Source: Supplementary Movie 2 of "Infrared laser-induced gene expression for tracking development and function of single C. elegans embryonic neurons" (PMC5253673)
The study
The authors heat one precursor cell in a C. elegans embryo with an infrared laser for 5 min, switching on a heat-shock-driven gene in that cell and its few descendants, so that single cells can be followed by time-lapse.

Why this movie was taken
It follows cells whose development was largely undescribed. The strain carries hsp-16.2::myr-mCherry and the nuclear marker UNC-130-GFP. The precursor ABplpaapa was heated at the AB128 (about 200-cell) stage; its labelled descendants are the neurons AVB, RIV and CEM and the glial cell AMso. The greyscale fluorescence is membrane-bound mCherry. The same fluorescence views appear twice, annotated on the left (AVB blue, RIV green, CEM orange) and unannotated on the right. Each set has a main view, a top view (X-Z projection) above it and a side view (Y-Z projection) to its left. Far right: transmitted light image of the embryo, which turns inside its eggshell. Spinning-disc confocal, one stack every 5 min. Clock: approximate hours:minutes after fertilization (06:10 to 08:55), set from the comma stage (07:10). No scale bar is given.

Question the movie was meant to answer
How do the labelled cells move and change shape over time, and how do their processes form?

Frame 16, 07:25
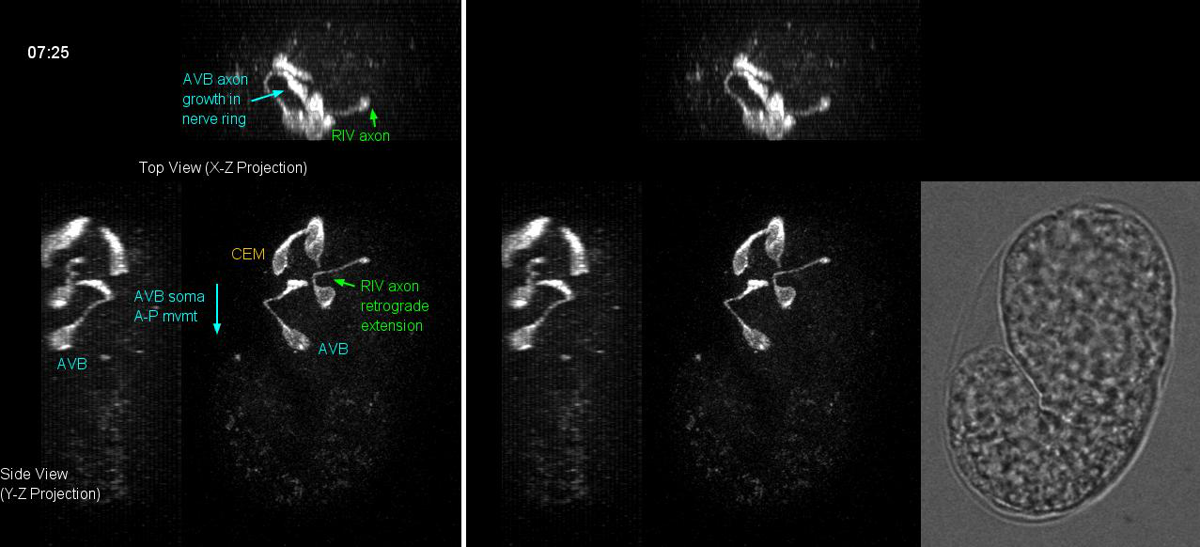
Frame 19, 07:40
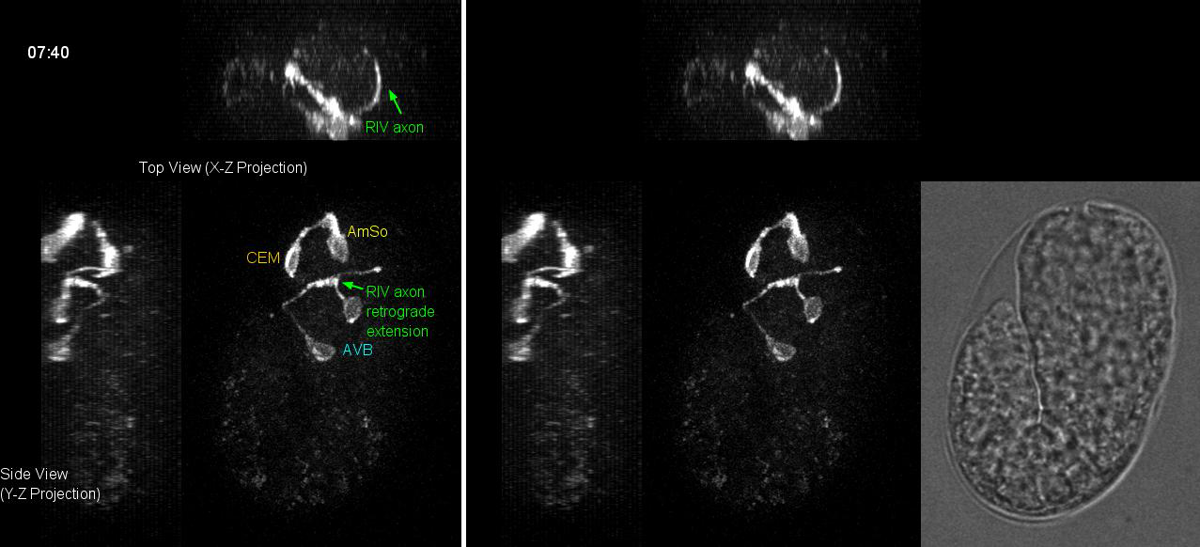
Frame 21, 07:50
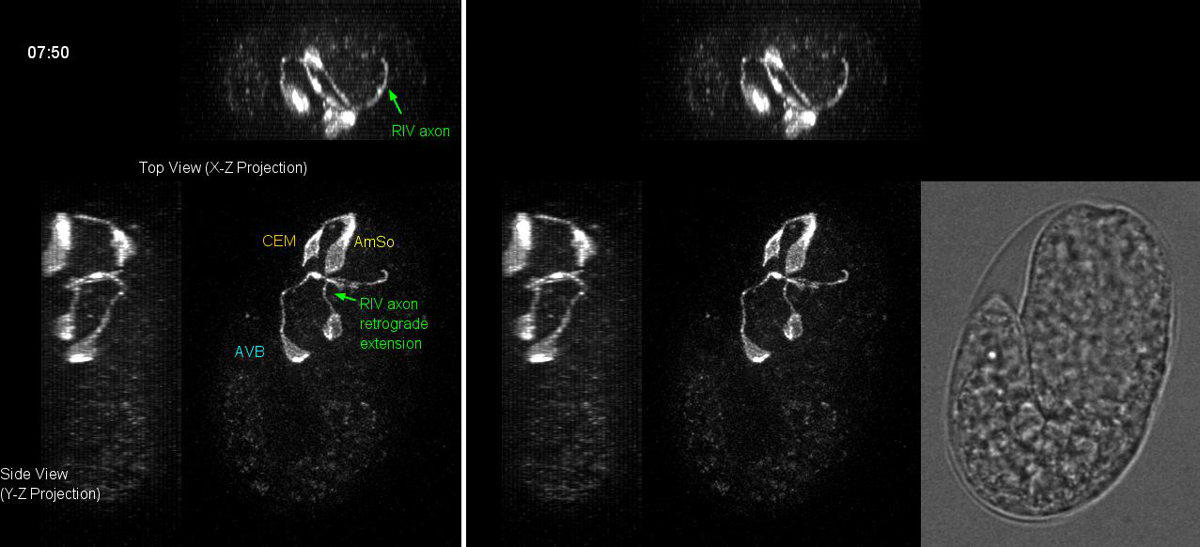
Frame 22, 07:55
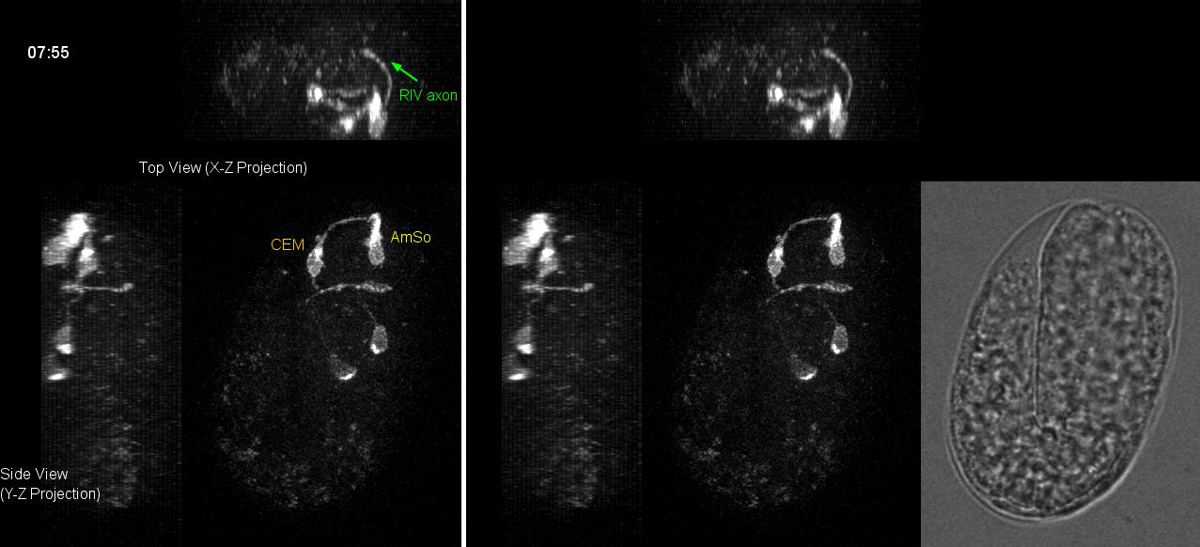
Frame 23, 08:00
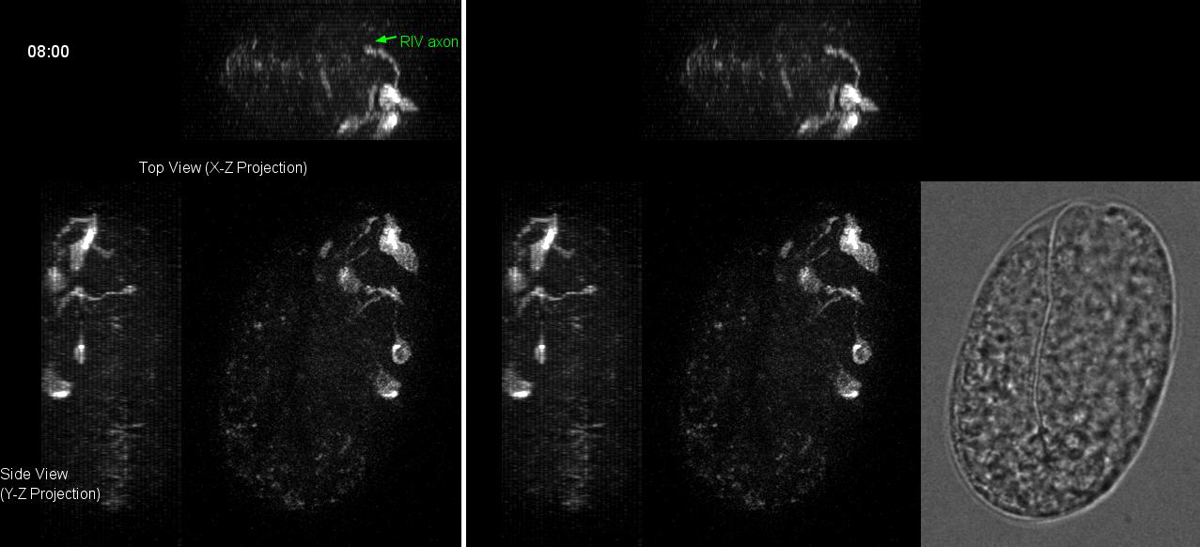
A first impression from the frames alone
CEM's dendrite tip stays joined to AMso's front end while the somata part, then comes apart as death begins. Seen: from about 07:20 to 07:55 CEM's thinning process arches to the same front point as AMso while the somata spread apart. By 08:05 to 08:10 two separate tips can be distinguished. This is odd because AMso serves the amphid, while CEM's dendrite belongs in males to the cephalic organ. Established (from memory of the lineage): AMso and the ventral CEM are sisters. Inference: the dendrite may start as a retained sister contact at an apical junction or division site, stretched as the cells part, before it sorts into the proper organ. The separation could be sensillum sorting, loss of adhesion during death, or simply a better viewing angle.

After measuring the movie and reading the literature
Sister cell tips look joined, but gap seen
In one embryo, the front view makes the short-lived neuron CEM look joined at the nose to its sister glial cell AMso, but the side view shows a gap between their tips from 07:15 to 07:35, so they did not stay joined until CEM died; whether they touch again at 07:40-07:50 cannot be settled.

What could not be tested comes first: this is one embryo, without the raw stack or a junction marker, and neither other movie labels these cells. So contact, adhesion and organ membership stay untested.

CEM is a male sensory neuron that dies in hermaphrodite embryos; its sister AMso is a glial cell of the amphid (Fig. 3a). The first reader saw CEM's dendrite stay joined to AMso's front end while the cell bodies parted, then come away as death began, and proposed a stretched sister contact.

The overlap is real in the main view. But that view is a flattened stack. The movie's side and top views are projections of the same stack with matching brightness, so a link as bright as the one in the main view must show in all.

From 07:15 to 07:35 it does not. In 5 of 5 frames the side view has a gap of 33-41 units, while the main view gives 92-163. In the same five frames AVB's thin process reads 55-109, and blank embryo gives medians of 21-26 with 95th percentiles of 33-48 for comparable gaps; one frame, f16, is slightly above its null. At 07:00 the same measure finds the sisters joined. The gap is widest at 07:20, 12.6 pixels or about 2.5 micrometres, some 45 minutes before CEM's round dying body appears at 08:05.

The rest of the window is less clear, and part of it goes against a simple gap. At 07:40-07:50, 3 of 3 frames have 55-61 units between the tips, more than background. The tips are then within about one optical slice, touching or not; the AVB control also fails at 07:40-07:45. At 07:55 the views overlap and cannot be used. So 4 of 8 frames in the claimed window show a gap and none proves a joint.

The separate ends at 08:05-08:10 follow a turn of the embryo, and Methods describe an exposure and laser change after twitching. In-plane distances then, 5.8-17 pixels, show no clear increase over 07:20, though they are not directly comparable.

I conclude that a continuous joint until death is not supported. The ordinary reading, that each ending stays near the nose while its cell body moves back, is inferred. The paper reports retrograde extension of both cells and prints the overlap and later separate ends in Fig. 3f without discussing contact. Work on head pores, the amphid rosette and midbodies gives precedents, but no test for CEM. The raw stack at 06:55-07:55 with a junction marker would decide it.

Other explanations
1. Retained sister contact or division-site tether stretched until death. For: sisters (Fig. 3a), adjoining until 07:00-07:05; midbody material at amphid dendrite tips. Against: gap in 5 of 5 frames at 07:15-07:35 (f14-18), 30-50 min before the round dying soma at 08:05. A link too dim to display is not excluded. About 0.05.
2. Early true junction lost at 07:05-07:15 as organs sort. For: joined f11, apart f14. Against: joined can mean merely adjacent below z resolution; no marker. About 0.25.
3. Loss of adhesion during death. Against: a gap is already there before death and there is no measured clear increase afterwards; but a new contact at 07:40-07:50 lost by 08:05 is not excluded. About 0.05.
4. Re-approach with physical contact at 07:40-07:50. For: gap signal above background in 3 of 3 frames f19-21. Against: blur of two tips one slice apart would give the same; the embryo turns at f20-21. About 0.3.
Rivals 2 and 4 can be true together with the best explanation.

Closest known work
Nearest: PMC5253673 (opened, source): same cells and the same published frames, retrograde extension, dendrite before death. What is left as new: only the measured side-view gap and later approach in this one movie; neither is a biological finding yet.
PMC7900421 (opened): head pores move together, amphids by towing, labial and cephalic ones independently; CEM not found in the passages read.
PMC6400498 (opened): amphid rosette includes sheath and socket glia and five non-amphid neurons that leave about 40 min later; similar early shared contact then sorting, but CEM not found.
PMC6983721 (opened): midbodies cluster at the amphid rosette centre and some components stay at dendrite tips; precedent for rival 1, not CEM/AMso.
PMC11151937 (opened): review; CEM is an additional cephalic-organ neuron in males; dendrites and glia are part of the skin epithelium.
PMC12675366 (opened): amphid review; no CEM passage found.

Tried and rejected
X-Y connectivity alone gives a strong path in every frame 11-21 and so cannot test the claim. The first 3D pass called f15 joined because the AMso seed landed at CEM's depth; depth-limited seeds give a gap. The first AVB control endpoint at f16 was misplaced (48); redone automatically it is 57. The AVB control fails in f19-20 (36, 30), inside the null range, so a low path there would not prove a gap. f22 (overlap in Y-Z, dim process in X-Y) and f23 (faint, motion-affected) were set aside; f24 onward are bright, saturated and moving.

